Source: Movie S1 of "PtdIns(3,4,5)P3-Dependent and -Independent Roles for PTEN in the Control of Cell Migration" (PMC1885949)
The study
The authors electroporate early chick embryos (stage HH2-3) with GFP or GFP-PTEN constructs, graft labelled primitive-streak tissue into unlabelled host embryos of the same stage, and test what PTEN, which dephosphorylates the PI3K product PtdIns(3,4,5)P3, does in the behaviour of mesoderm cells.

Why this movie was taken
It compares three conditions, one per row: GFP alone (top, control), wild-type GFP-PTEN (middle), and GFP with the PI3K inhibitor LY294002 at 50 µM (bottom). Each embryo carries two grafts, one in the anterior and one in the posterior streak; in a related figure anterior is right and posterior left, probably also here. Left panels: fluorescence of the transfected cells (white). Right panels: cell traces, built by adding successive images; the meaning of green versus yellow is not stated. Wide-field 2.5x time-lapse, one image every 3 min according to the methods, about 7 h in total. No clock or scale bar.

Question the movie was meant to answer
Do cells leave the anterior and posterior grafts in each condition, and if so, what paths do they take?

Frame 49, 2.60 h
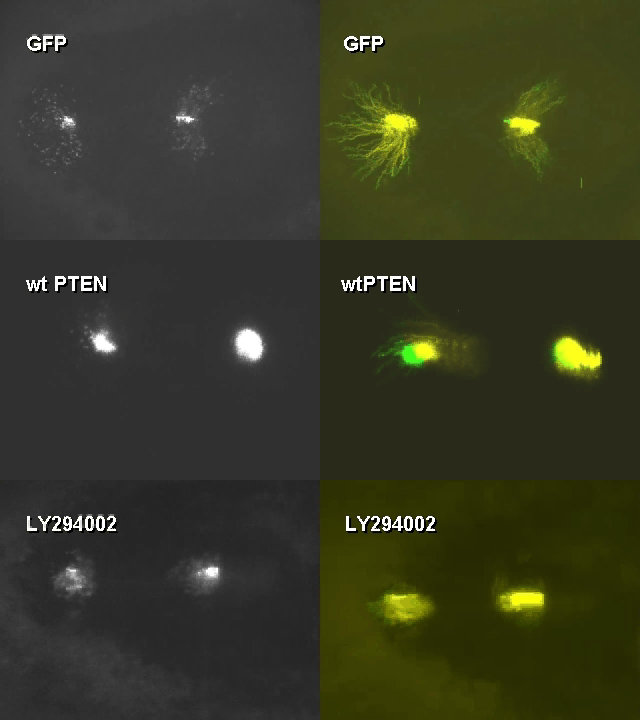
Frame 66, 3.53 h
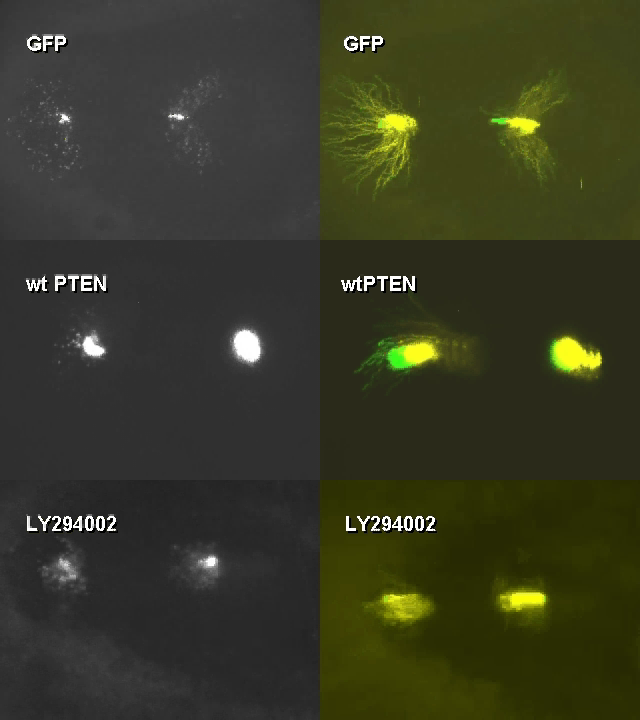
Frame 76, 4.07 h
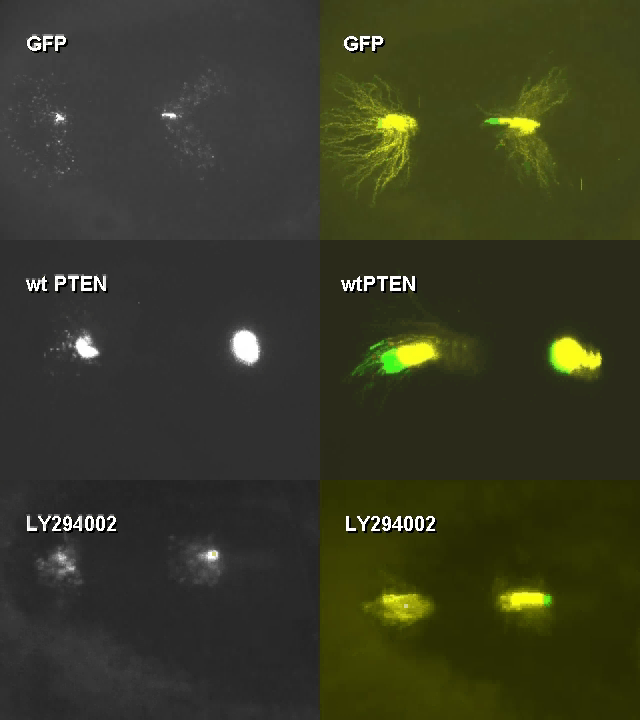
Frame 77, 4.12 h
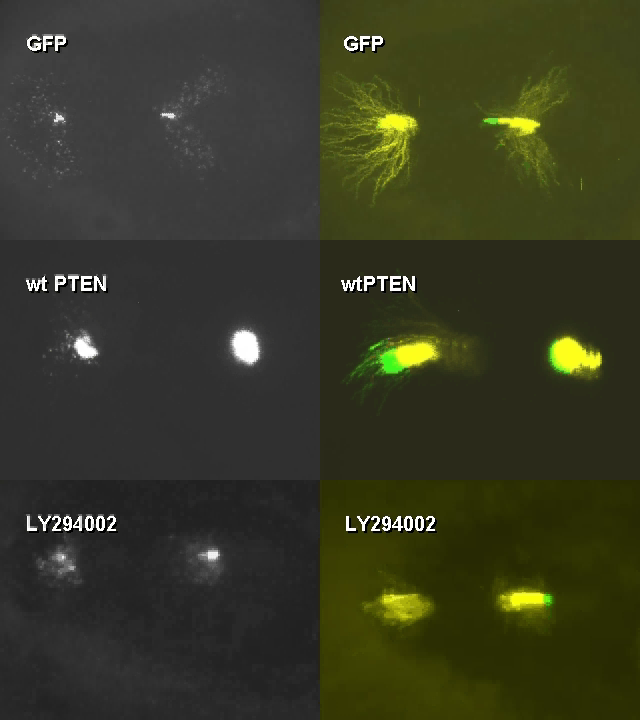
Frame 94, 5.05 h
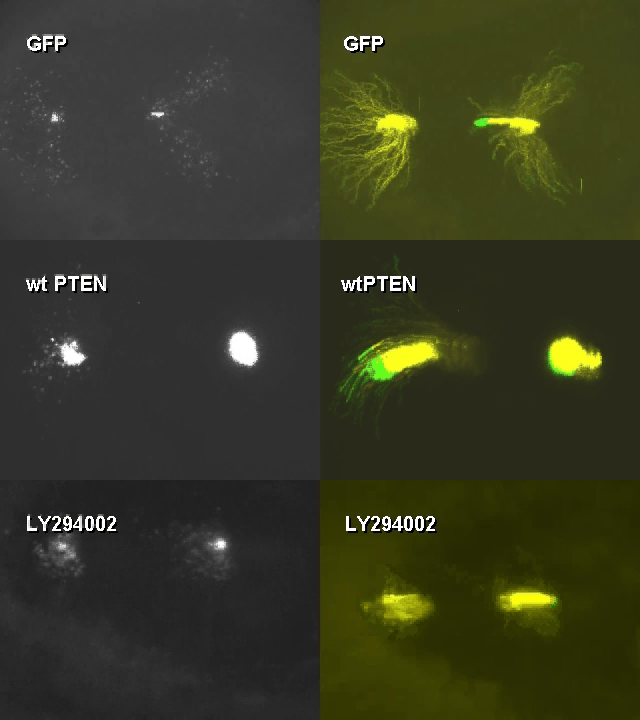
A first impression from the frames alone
The dispersed anterior cells lie on opposite sides of the core in the two hosts: ahead of a retreating core in control, behind an advancing core under LY294002. Seen: from about 2.4-2.8 h the control core slides posteriorly and the cells form a V opening anteriorly. Under LY294002 the core advances anteriorly, and its loose cells form a halo that trails posteriorly, with a rather sharp anterior boundary at the level of the core and almost no cells ahead of it. Inference: much of the overall pattern could be the wake of a moving axial source plus lateral spreading, so part of the apparent 'misrouting' under LY294002 could come from axis motion and not from lost cell guidance. This cannot be the whole explanation, because control tracks already tilt anteriorly before the core clearly retreats and the wing tips gain ground anteriorly. The notes describe both movements but do not treat the mirrored geometry as one kinematic effect.

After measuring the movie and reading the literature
Opposite core motion mirrors the scattered-cell pattern
In the one control embryo the labelled streak core slides backward and its scattered cells end up in front, while in the one embryo given a PI3K inhibitor the core moves forward and its cells end up behind; measured from where each core started, neither group of cells is thrown to its side, so most of the reversal comes from the cores moving in opposite directions.

Scattered mesoderm cells end up on opposite sides of the anterior core in the two hosts: 77 of 78 spots ahead in control, 29 of 43 behind and 2 ahead under LY294002. The control core is nearly still until about 2.5 h and then moves posteriorly, 187 to 137 px; the LY core moves anteriorly, 189 to 233. Distance between grafts, which drift cannot alter, falls from 116 to 86 px and rises from 114 to 164 px.

Is the mirror made by cells or cores? I put each core back to its starting point. LY cells then lie 29 ahead and 6 behind if that point is fixed, and 16 and 18 if it is carried 23 px with the fastest lateral host landmarks. Control cells lie 41 and 23, or 31 and 30 if carried 10 px. The reversal disappears. All 107 control track fragments outpace their core and 45 of 53 LY fragments lag theirs, while pooled raw cell velocities agree, +0.11 and +0.10 px/frame.

That is not the whole story. Before and at the start of core retreat 28 of 29 control fragments already go forward, and 41 of 78 cells finish ahead of everything the core covered (31 with 10 px host allowance), so a passive wake with sideways shedding fails for the control. Pooling also hides a phase, frames 46-75, when 3 of 12 LY fragments go forward against 30 of 39 in control. LY cells lag two of three host landmarks slightly, and about 6 of 43 lie behind the swept window. A modest backward component under LY is therefore open. LY cells spread less sideways, though cropping at the frame edge exaggerates this.

All six main figures and the grafting supplements were examined. Fig. 4 plots both geometries at 14 h, including apparently another LY embryo with its core still at the front. The passages I read call LY migration 'essentially random' and do not discuss the axis. TPTE-R cells scatter on both sides of their core (Fig. 6E'); TPTE C2 cells trail a forward core without LY (Fig. S7A'), so the drug is not required for a trailing pattern.

Displacement of cells by a moving node is known (PMC2435575), as is the active-passive problem (PMC3394114). Seen: the counts, and the opposite core motion, in one embryo each. Untested: why the LY core advances. A younger host or a host-level drug effect would both fit.

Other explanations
A. Lost guidance alone (paper: 'essentially random'). For: rounded cells in Fig. 4E''; C2-domain and TPTE-R grafts scatter in hosts not given LY (Fig. 5E, S7, 6E'). Against as full account: random scatter around a still source is two-sided, as TPTE-R looks in Fig. 6E', while LY is 2 ahead/29 behind of 43. About 0.15.
B. Wake with purely lateral release explains both. Against: 41 of 78 control cells ahead of the swept window, early forward tracks 28 of 29. About 0.03.
C. LY cells actively move posteriorly in the host. For: 3 of 12 tracks anteriorward at f46-75 (median -0.12 raw); -0.07 [-0.13, -0.03] against the two fastest landmarks; about 6 of 43 behind the swept window; f1-45 -0.14 host-relative (n = 10). Against: +0.04 against landmark (120,185); 20 of 25 and 18 of 24 tracks anteriorward later. Unresolved; a contribution is about 0.25 likely.
D. The LY host is just younger (n = 1, HH2-3). For: a streak still elongating would look like this. Against: Fig. 4C', E still show a forward core at 14 h. About 0.25 for the 7 h movie; this concerns why the core moves, not whether core motion makes the mirror.
E. Drift artefact. Against: inter-graft distances change in opposite senses. Below 0.05.

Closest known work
Nearest: PMC1885949 itself (passages and all main figures opened): plots the geometry, explains it by lost directionality. Nearest in idea: PMC2435575 (opened, passages): at HH7-9 anterior-streak cells show little lateral movement and 'appear to be displaced by the regressing node', whereas HH4 cells migrate extensively. Same: node motion shapes the pattern. Differs: later stage, no PI3K inhibitor, node never advances. PMC3394114 (opened, passages): review from the same laboratory; active versus passive motion is hard to separate; cites the PI3K/PTEN work. PMC3071786 (opened, passages): LY294002 in chick streak alters TBX6, FGF4, SNAI2; passages gave no regression or core-frame result. PMC12578438 (opened, passages): normal mesoderm migration; no PI3K test in passages. PMC2868022: title/abstract only. Left as new: only the count-based separation of core and cell motion in this LY/control pair.

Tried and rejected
AGAINST MY READING: pooled raw velocities match, but f46-75 differ in sign (control 30 of 39 anteriorward, LY 3 of 12); LY lags two of three landmarks; 8 of 53 LY tracks outpace the core; with +23 px host motion the control is 22 ahead/43 behind, though its landmarks moved only 6-15 px; S7A' shows a trailing pattern without the drug. My first draft said LY cells lack early forward runs: withdrawn, since 7 of 8 LY tracks at f26-35 go forward in the raw frame.
REJECTED MEASURES: intensity fraction ahead in LY before f90 (axial background); affine LY host field after f98; control landmark (40,60), the text label; LY posterior core before f17 and at f129-130 and PTEN posterior core before f25 (label mask); trace panels, whose graft positions differ from the raw panels. Searches on PI3K and regression and on passive motion found no paper making this comparison, open-access titles and abstracts only.

